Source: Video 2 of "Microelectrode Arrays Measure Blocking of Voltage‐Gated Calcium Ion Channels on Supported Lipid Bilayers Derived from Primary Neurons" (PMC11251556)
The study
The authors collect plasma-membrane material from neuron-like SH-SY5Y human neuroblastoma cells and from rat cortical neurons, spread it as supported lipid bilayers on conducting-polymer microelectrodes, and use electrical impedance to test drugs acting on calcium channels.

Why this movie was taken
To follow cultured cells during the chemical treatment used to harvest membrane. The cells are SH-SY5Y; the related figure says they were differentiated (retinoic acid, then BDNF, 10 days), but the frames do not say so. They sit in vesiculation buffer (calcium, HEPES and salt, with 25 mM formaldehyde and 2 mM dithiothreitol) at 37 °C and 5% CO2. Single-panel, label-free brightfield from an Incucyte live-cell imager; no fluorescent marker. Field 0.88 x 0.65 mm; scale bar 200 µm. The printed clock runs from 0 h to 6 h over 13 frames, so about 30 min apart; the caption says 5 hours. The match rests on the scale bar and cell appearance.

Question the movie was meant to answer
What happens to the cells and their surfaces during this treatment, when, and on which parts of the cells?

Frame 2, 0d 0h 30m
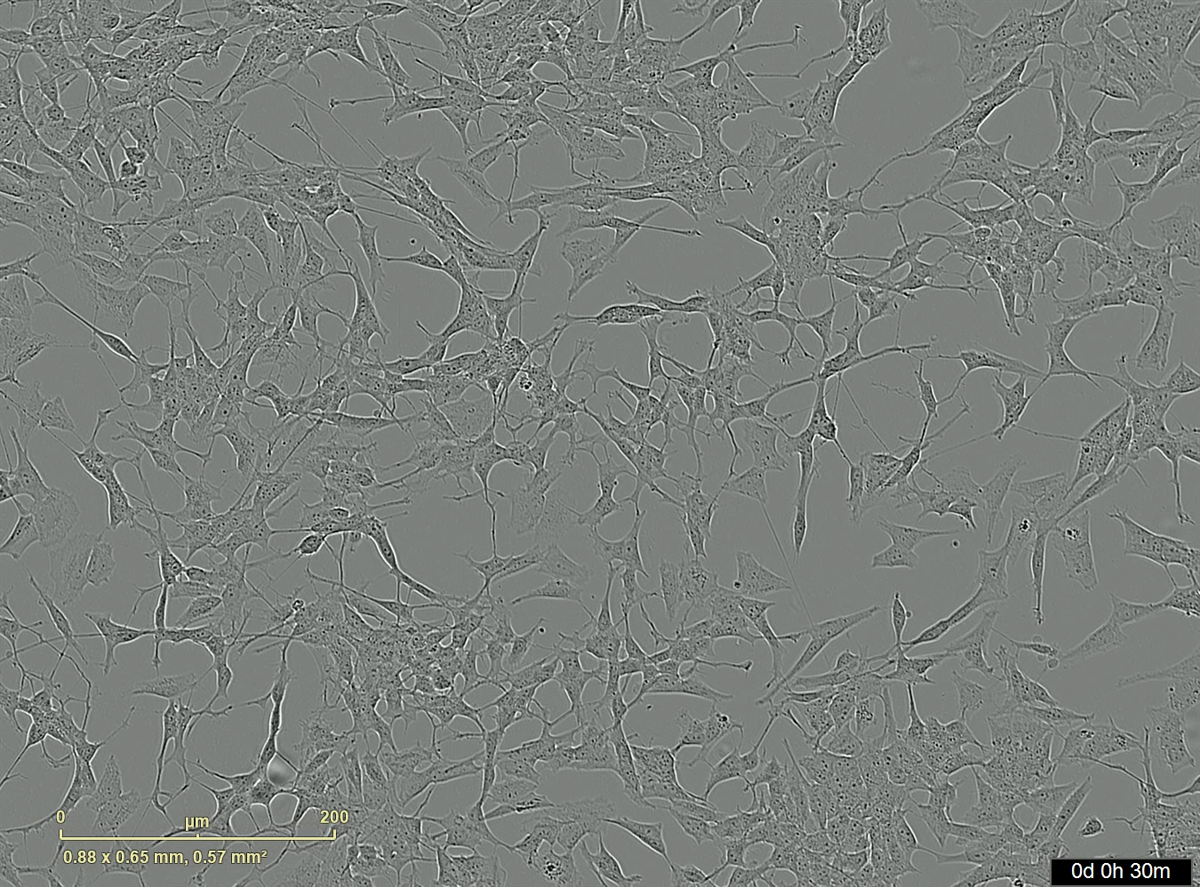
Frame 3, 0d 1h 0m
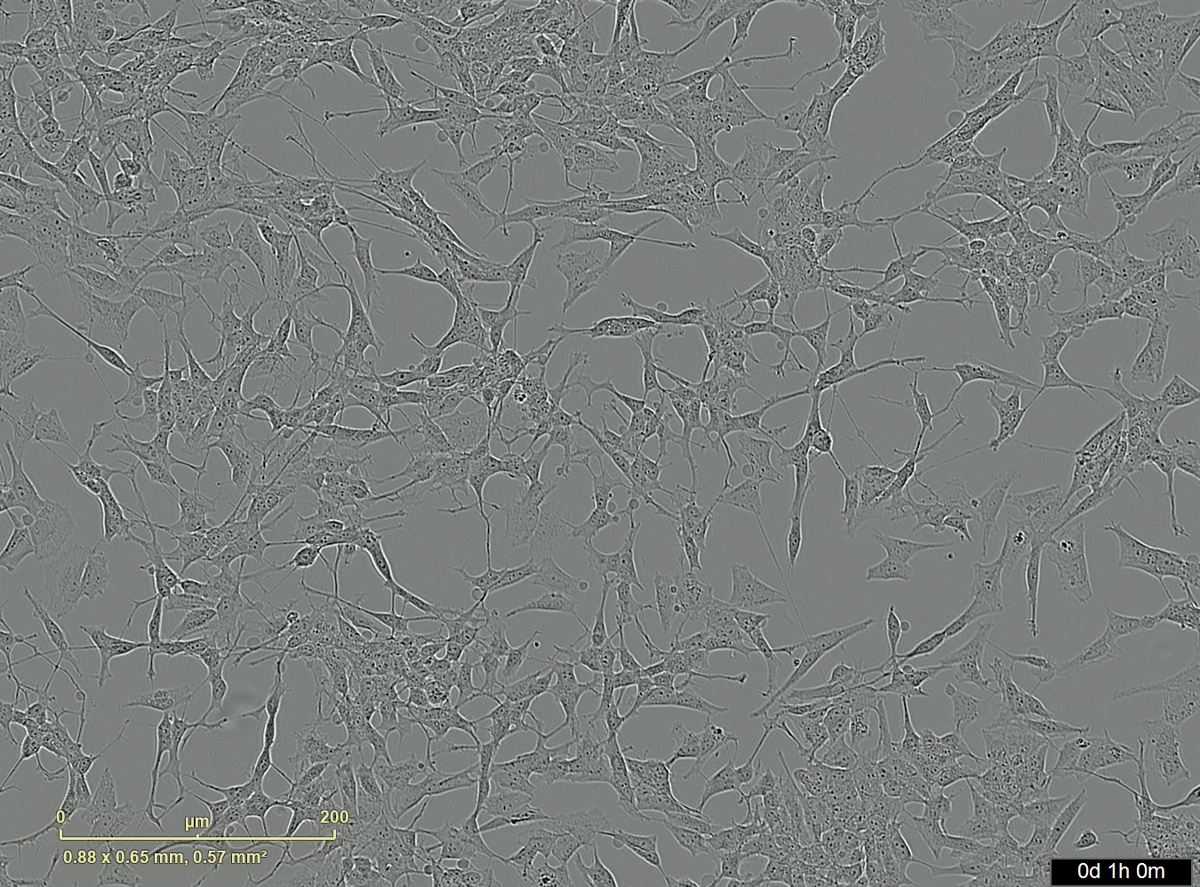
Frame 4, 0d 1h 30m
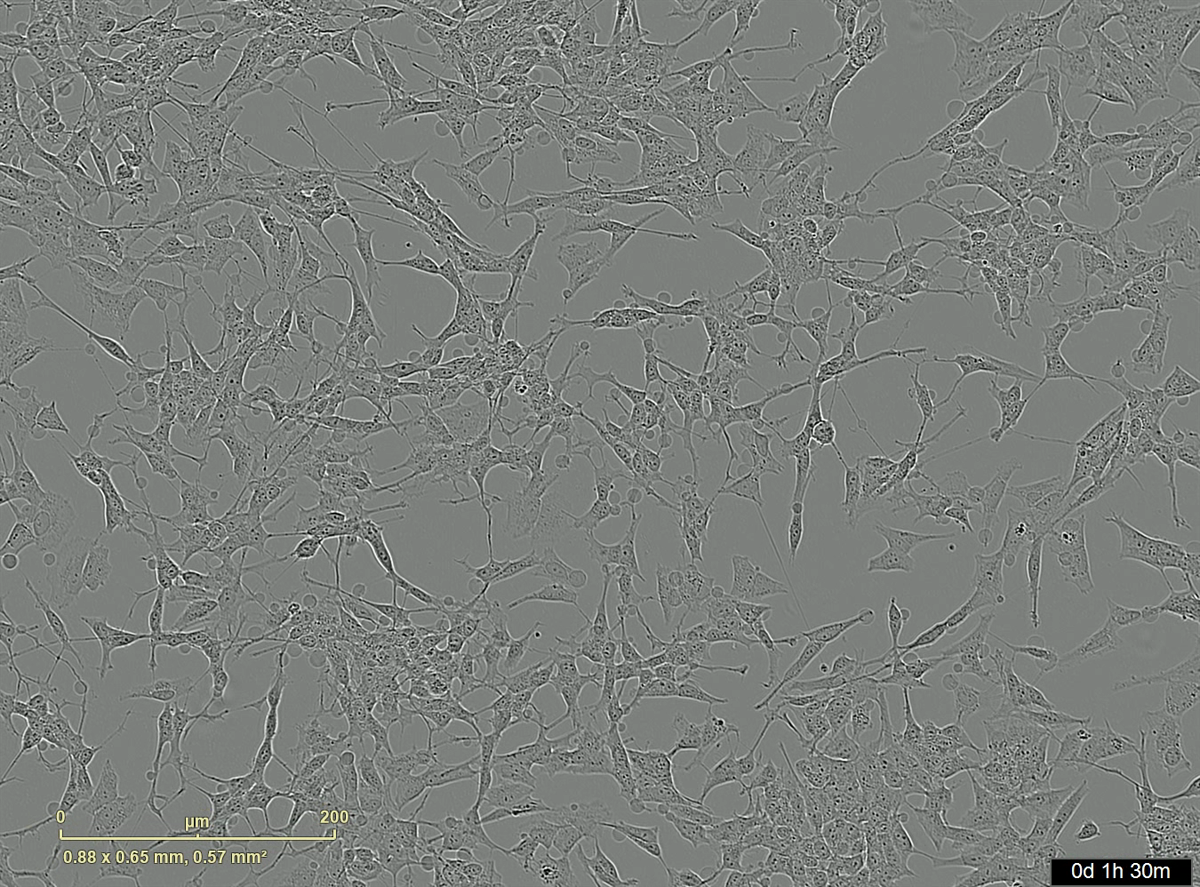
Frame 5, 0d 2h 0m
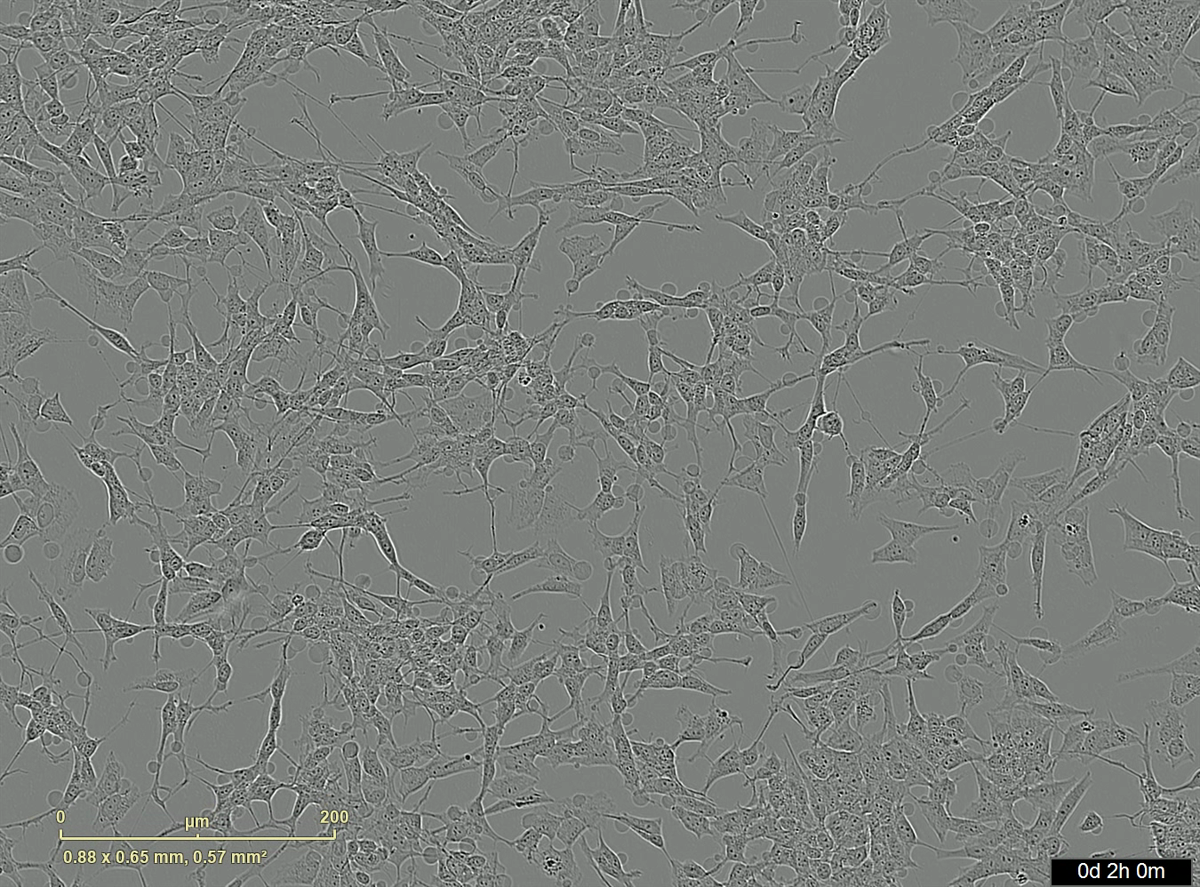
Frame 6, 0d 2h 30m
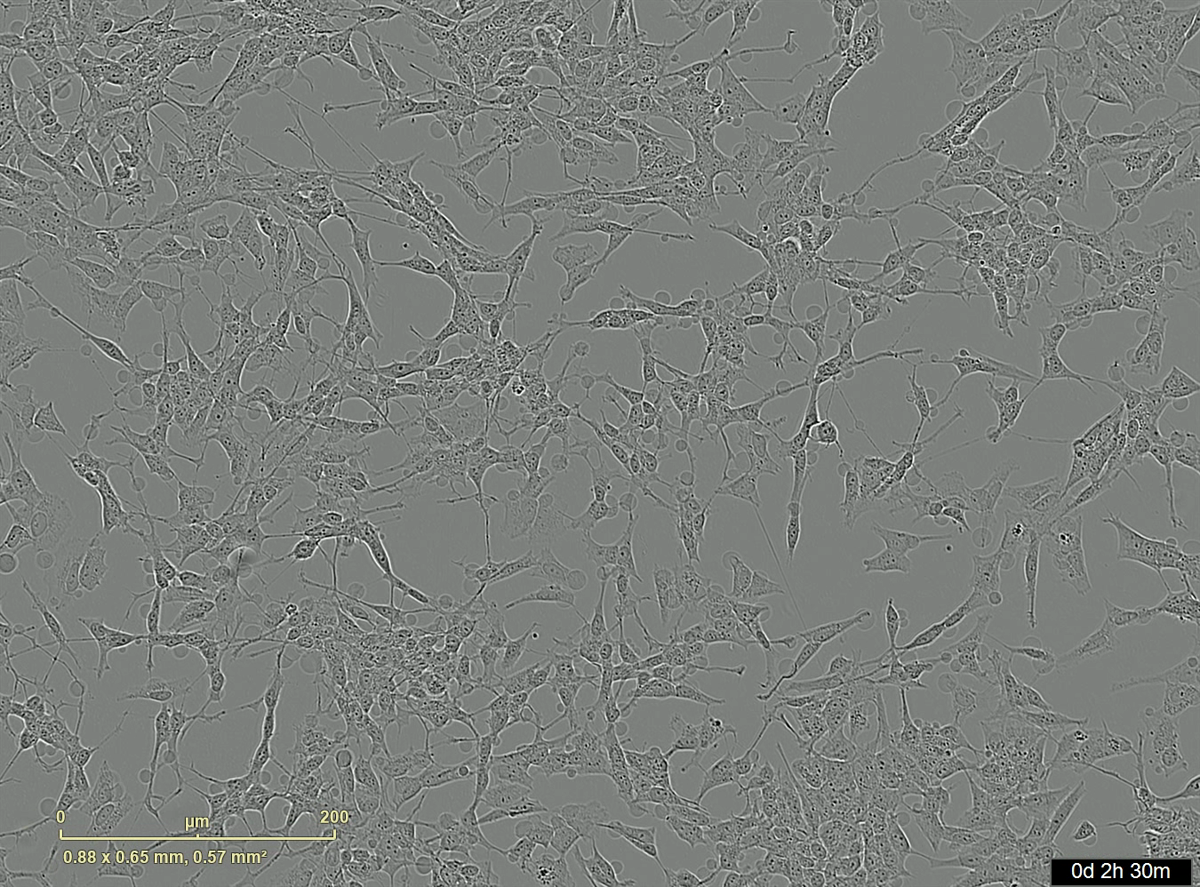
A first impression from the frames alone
A thread slides sideways along its supports for hours after fixative is added. Frames: the thread is smooth and steeper at the start, becomes beaded, and moves tens of micrometres along its supports over the movie, including about 5–7 µm between 4 h 30 min and 5 h, when most bodies and neurites are still. Established: membrane tethers on fluid membrane can slide to shorten themselves, and pearling follows raised tension or lost internal support. Inference: the thread may be a membrane tube whose ends sit on fluid, cortex-free membrane. If so, its movement is a built-in readout showing that surface membrane stays fluid late in treatment while the scaffold is locked. Drag by floating debris is an alternative.

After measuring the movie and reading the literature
One thread between cells slides during fixative treatment
While neuron-like cells sat almost still in a mild fixative that makes their surface bubble, one hair-thin thread out of eleven examined slid sideways by tens of micrometres over six hours, its lower end moving in the same direction as a dark granule and usually beside a faint bubble-like ring; what pulls it is unknown.

Missing first: no label shows membrane, actin or microtubules, no photobleaching tests fluidity, and no untreated movie has a comparable frame rate. The prediction that could be tested, that sliding shortens the thread, mostly failed.

The motion itself is real. In cells held in formaldehyde and dithiothreitol, one very thin thread across a gap moves along two processes while the cells barely move. Raw frames jump by up to 21 µm, but after alignment the residual is 0.2 µm and the thread still moves. It is one of eleven threads examined: seven others stayed within 1.1 µm, one stepped about 2 µm, and two changed only at 6 h, at a shared node carrying a bleb.

The two ends behave differently. The upper end travels about 41 µm between 1.5 and 6 h. The lower end is almost fixed for 3 h, then advances 28 µm in uneven steps. In the same intervals after 4 h a dark granule advances 20 µm along the lower process, and a faint ring sits near the foot in most frames. One bead can be followed from 1.5 h and a second from 2.5 h, so this is one thread. The foot-to-second-bead distance falls from 43 to 30 µm, while the stretch above that bead grows from about 3 to 23 µm. A rigid, crosslinked filament would not do this.

The proposed mechanism is only partly supported. The thread lengthens from 39 to 55 µm in the first 4 h, as the top runs ahead. In the five later intervals with foot motion, length falls in two and rises in three. Thread tension may move the foot, but something else must pull the top: local drag, a loose bleb, or residual cell activity. Field-wide flow is not seen. Fluid membrane and absent cortex remain inference. Beading increases, but the thread is uneven from the start, and one control thread also became more uneven.

In the cortical-neuron movie one thread corner shortens its path from 84 to 56 µm in the first hour and then stays put: related, but not hours of sliding.

The source paper counts and sizes blebs; the passages read, Figures 1, 2, 3 and 6 and the supplement do not show or mention a sliding thread. The nearest known result is tension-driven sideways motion of living axons (PMC5478281). What is left as new is one case of such motion lasting hours under vesiculation chemistry: a lead, not yet a readout of membrane fluidity.

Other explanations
1. Stage jumps or registration: excluded.
2. A different thread replacing the first: unlikely after 1.5 h (bead followed); about 0.1 between 1 and 1.5 h, where tilt jumps from 15° to 31°.
3. Local drag by fluid, debris or a loose bleb on the upper end: about 0.35 for the top's motion. For: the top moves against tension; debris passes in frames 2 and 5; the top lies beside a faint ring at 6 h. Against: no field-wide flow, 1-5% of textured tiles shift more than 1 px; a node elsewhere moves the other way. Not tested directly.
4. Residual motility or granule transport in incompletely fixed cells: about 0.25. For: stepwise granule and foot motion, mild formaldehyde. Against: bodies and neurites nearly still.
5. Swelling blebs pushing the thread: about 0.1; no bleb big enough is seen at the foot.
6. Thread passing above the upper process and anchored elsewhere: open; the kymograph did not resolve the upper attachment. It would change what the top rests on, not the foot's motion.

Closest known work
Nearest: PMC5478281 (opened). Live olfactory axons zipper and unzip; a vertex moves sideways under tension, adhesion and friction. Same: lateral motion of thin processes. Differs: living axons, no fixative, no bead-spacing change or granule. Left as new: one case of such motion lasting hours in formaldehyde/DTT buffer.
PMC8275823 (opened): vesicles travel on living neurites; only 8% shift on methanol-fixed neurons. Same: objects moving on a neurite surface. Differs: isolated vesicles, energy-dependent; favours rival 4.
PMC11900186 (opened): retraction fibres and tubes pulled from plasma membrane vesicles bulge under raised tension. Same: tension-driven bulging. Differs: no sliding described in the passages read.
PMC5579168 (opened): lipids and receptors diffuse in formaldehyde/DTT vesicles. Same: fluid membrane under this chemistry. Differs: vesicles, not neurites.
Listed in searches, not opened: PMC7018976 (beaded nanotube model), PMC3211838 (nanotube junctions), PMC5051640 (incomplete immobilisation by formaldehyde).

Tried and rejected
The first automatic tracing locked onto a fixed knob and was discarded; a check failed on a bug; a check uses hand-placed corridors, and in some frames flanking structures give as much contrast as the faint thread, so bead-based lines were used as a second check from frame 6. In my first draft I mislabelled the bead distances of a check as pixels; they are µm (59 px = 43.1 µm). Control T10 was left out of the thread set: its corridor lay beside a process, not on a thread. Rejected: sliding as shortening in general; field-wide flow; a fully smooth thread at the start. The upper-process kymograph found only fixed features.

